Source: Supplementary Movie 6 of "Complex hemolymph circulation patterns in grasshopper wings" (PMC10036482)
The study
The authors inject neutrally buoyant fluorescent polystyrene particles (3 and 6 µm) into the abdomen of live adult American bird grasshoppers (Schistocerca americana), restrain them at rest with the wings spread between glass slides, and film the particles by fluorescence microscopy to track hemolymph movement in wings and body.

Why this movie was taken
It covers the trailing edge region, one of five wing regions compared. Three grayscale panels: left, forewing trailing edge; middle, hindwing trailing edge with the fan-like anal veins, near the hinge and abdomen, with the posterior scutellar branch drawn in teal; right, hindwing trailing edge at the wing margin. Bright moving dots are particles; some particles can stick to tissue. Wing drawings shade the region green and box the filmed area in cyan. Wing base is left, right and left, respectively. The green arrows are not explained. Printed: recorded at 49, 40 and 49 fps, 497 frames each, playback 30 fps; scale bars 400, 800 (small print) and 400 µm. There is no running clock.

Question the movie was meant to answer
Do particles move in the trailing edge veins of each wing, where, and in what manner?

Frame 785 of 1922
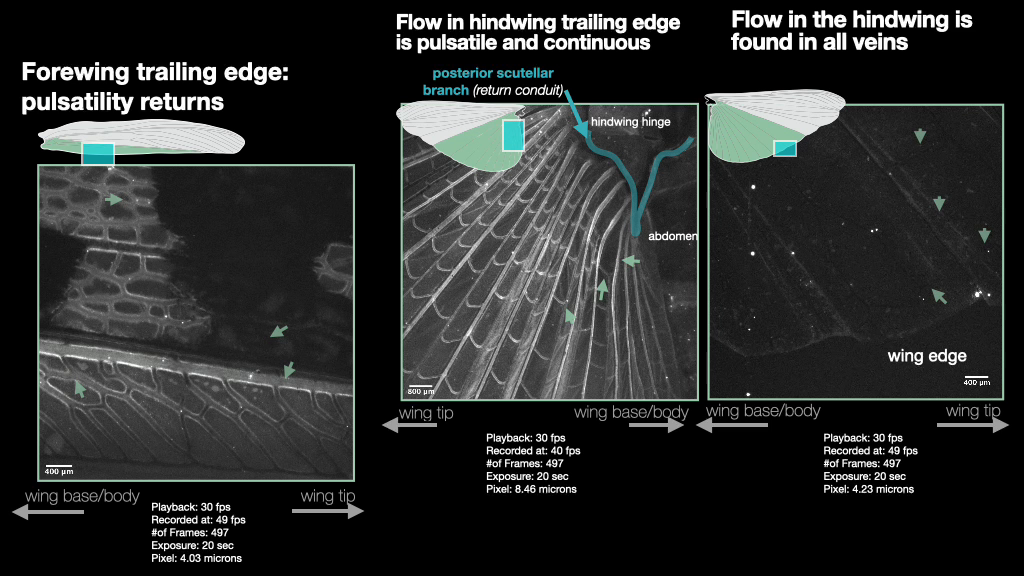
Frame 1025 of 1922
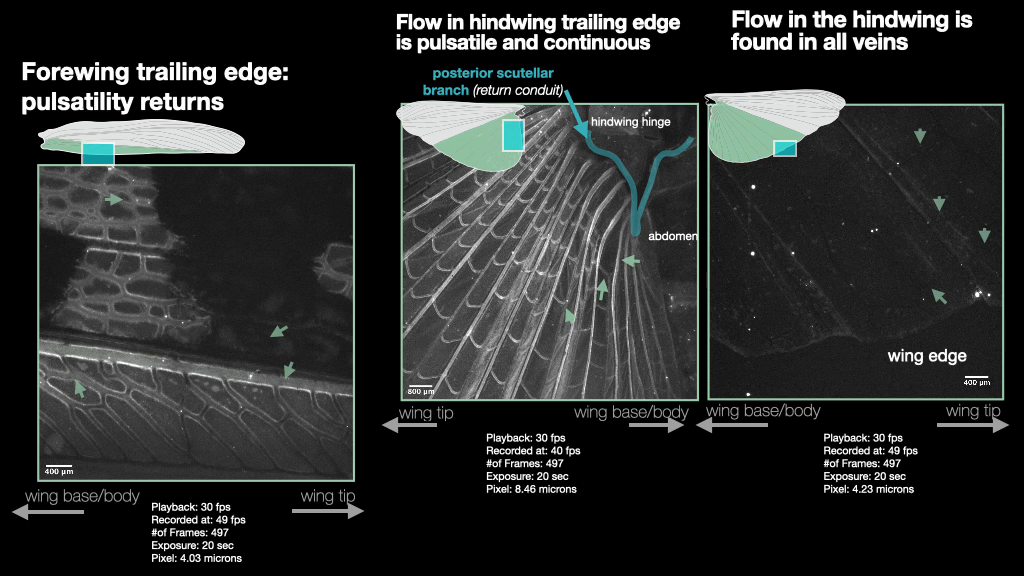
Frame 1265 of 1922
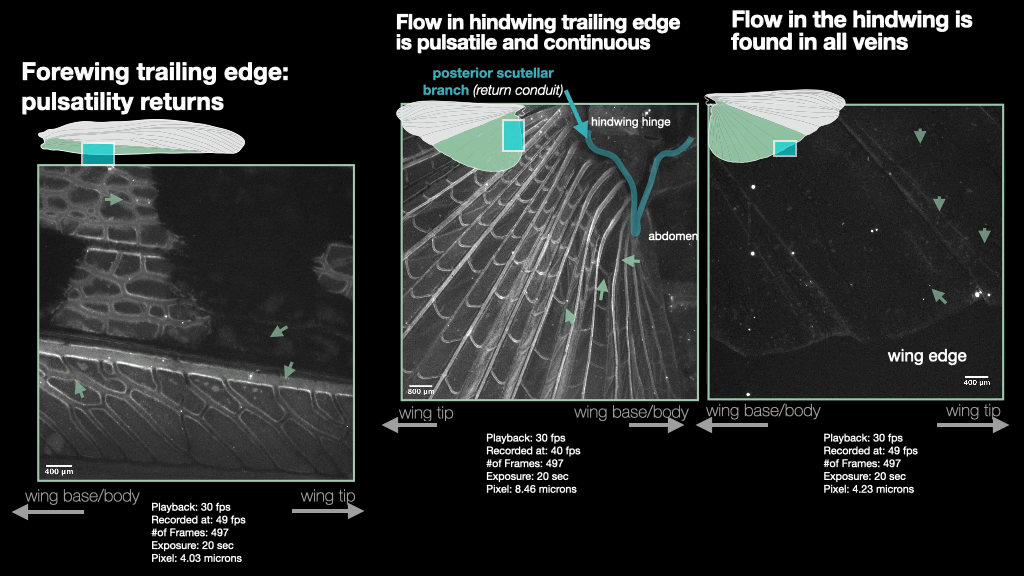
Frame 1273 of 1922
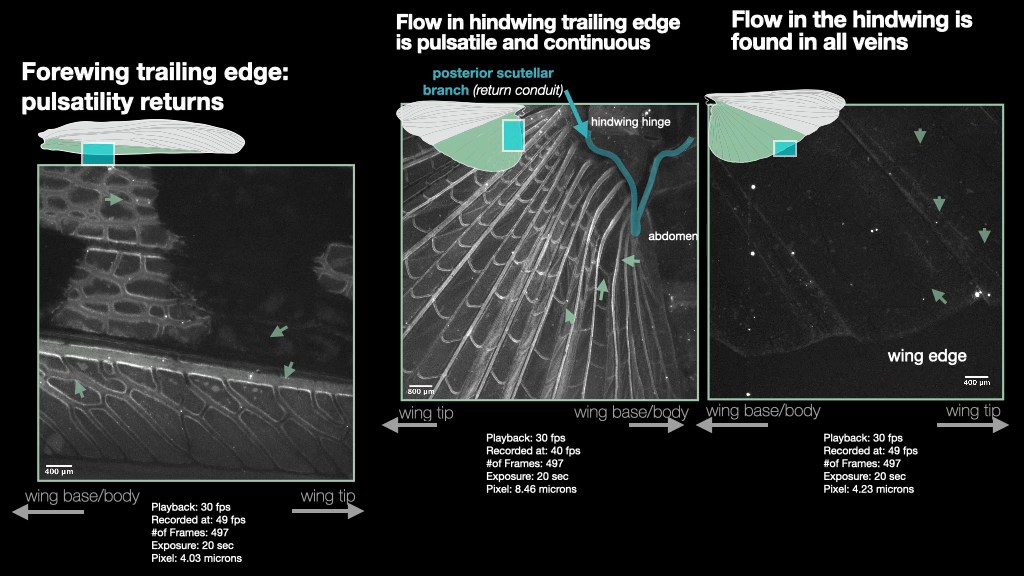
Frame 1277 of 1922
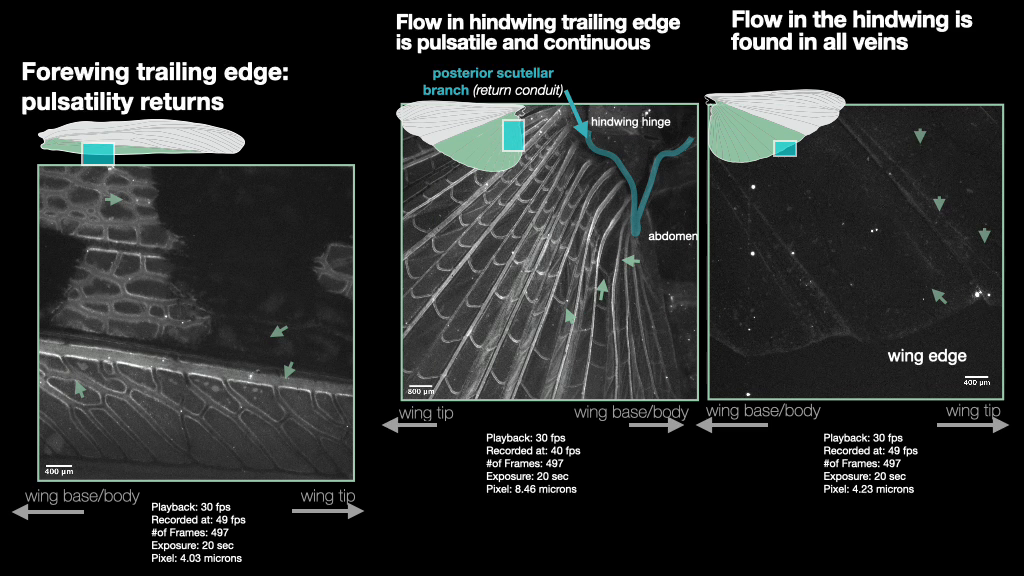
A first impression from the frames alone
Particles cross a longitudinal vein and continue along the cross-vein path instead of being carried off by it. Seen: one particle slows from about 0.16 to 0.08 mm/s and crosses the longitudinal vein. The other rests at its crossing for more than a second, then continues in the cross vein on the far side at about 0.33 mm/s, roughly double its earlier speed. Inference: if the longitudinal vein were the main drain here, both should have turned along it. Slow passage with continued lateral travel suggests that it has little axial flow at these points and acts as a wide, slow node, so transport at the margin runs across the vein pattern. A crossing at a different depth or brief wall contact could also slow a particle. Only two particles show this.

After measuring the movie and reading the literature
Wing-blood tracers slow near a long vein
At the edge of a grasshopper hindwing, two of two tracer beads that could be measured slowed at a bright line just before a long vein, but of three beads arriving at that vein only one was seen to cross, one stalled and one had not crossed when the clip ended, so the clip does not show that the long vein is a wide, slow crossing.

Blood in an insect wing can run along the long veins or step sideways through short cross veins. The first reader saw two beads cross a long vein at the hindwing margin and proposed that this vein is a wide, slow node. The anatomy cannot be tested from the movie, and the repeat test in another movie came out against a general rule.

The slowing itself is real. The panel holds a single pass (file frames ~617-1213) and then loops. The upper bead drops from 0.208 to 0.066 px per frame at the outer bright line; the lower one drops from 0.215 to 0.118 at the same line, so 2 of 2 measurable beads slow there. The lower bead then rests about 1.3 s at the dark line and leaves at 0.375. These changes are local: the upper bead speeds up while the lower slows, and stays slow while the lower restarts.

The crossing claim mostly fails. Of three beads that reach the dark line, one crosses. One, which the reader left out, stalls and creeps about 2 px towards the wing base. The upper bead is only arriving when the clip ends.

What the vein is remains inference. Movie 5, at higher magnification, shows long veins as narrow dark tubes, cross veins with pale ends, and a parallel bright line about 270 µm away. The band here has similar dimensions, and the cross-vein outline continues through it. I think it is membrane crossed by a cross-vein end (60%). A wide lumen (20%) is not excluded: the text gives trailing-edge diameters of 170-250 µm, although Fig. 4c gives a 35 µm radius.

The pale ends are not shown to be slow in general. In Movie 5 one bead accelerates smoothly from 0.16 to 0.76 through pale and dark parts, and another is no slower in its entry pale end than in the next dark part (0.47 and 0.44). Even here the upper bead was about as slow far out in the cross vein (0.106) as in the band.

The waits at the dark vein could be wall contact or slow flow. Lack of beads moving along the vein is weak evidence: in Movie 5 a bead that shifts about 330 µm along a long vein almost vanishes while inside it.

The paper already reports flow in every cross vein, variable behaviour at junctions and stepwise paths across the hindwing, drawn in Fig. 3d. A fly-wing model treats crossveins as bypasses. Only the single-junction speeds are new, from one clip.

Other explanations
1. The band is a wide, slow longitudinal vein acting as a node (reader's reading), ~20%. For: step down at its outer line in 2 of 2; B rests ~1.3 s at its far side with ~2 px axial movement; the text's 170-250 µm. Against: cross-vein outline continues across the band; bright lines break at T's crossing; Movie 5 anatomy; Fig. 4c radius.
2. Wall contact or lodging at the junction, for the stops of B and M, ~45% for that part. For: T keeps moving while B rests; the paper says particles stick, and Fig. 1c draws tracheae and nerves inside veins. Against: B restarts; both show ~2 px drifts.
3. Truly slow flow in the dark vein at the opening, ~40% for that part. For: B drifts marginward, M baseward. Against: two beads cannot separate this from rival 2.
4. Cross vein passing the longitudinal vein without joining, ~5-10%. For: near-straight path of B. Against: speed changes and dimming at the dark vein; a Movie 5 bead travels along such a vein.
5. Common pulse: rejected by the time-matched test. 
6. Encoding or loop artefact, <3%: smooth tracks, same in each pass.

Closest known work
PMC10036482 (source, opened): same animal and movie; reports transport through cross veins, junctions and across folds, with speed changes. Differs: no speeds at single junctions. What is left as new is only those single-junction speeds.
PMC11352024 (passages opened): hydraulic model of crossveins in Hawaiian fly wings; crossveins bypass parallel veins and two contiguous crossveins give a short route. Same theme of flow across the vein pattern; differs in being a simulation, without particle tracking.
PMC8444497 (abstract opening only): vein widths and tidal flow in Lepidoptera. PMC5155300 and PMC5841740 (abstract openings only): resilin vein joints in Odonata, no hemolymph flow.

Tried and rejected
My own first reading, that Movie 5 confirms slowing in pale cross-vein ends: rejected. Whole-segment averages for c3 (0.347 pale, 0.598 dark) hid a smooth acceleration, and c1's entry pale end was not slower than the next dark part. Later loop passes as extra events: rejected. Common pulse: rejected. Lack of moving dots along the long vein as evidence of no axial flow: rejected, because the Movie 5 bead that travels along a dark long vein falls from a signal of ~112 to ~3-11, so this method would miss most such movement. Search for c1 leaving the lower long vein in Movie 5: no clear exit before the loop ends, one region searched. One script failed and was rerun.

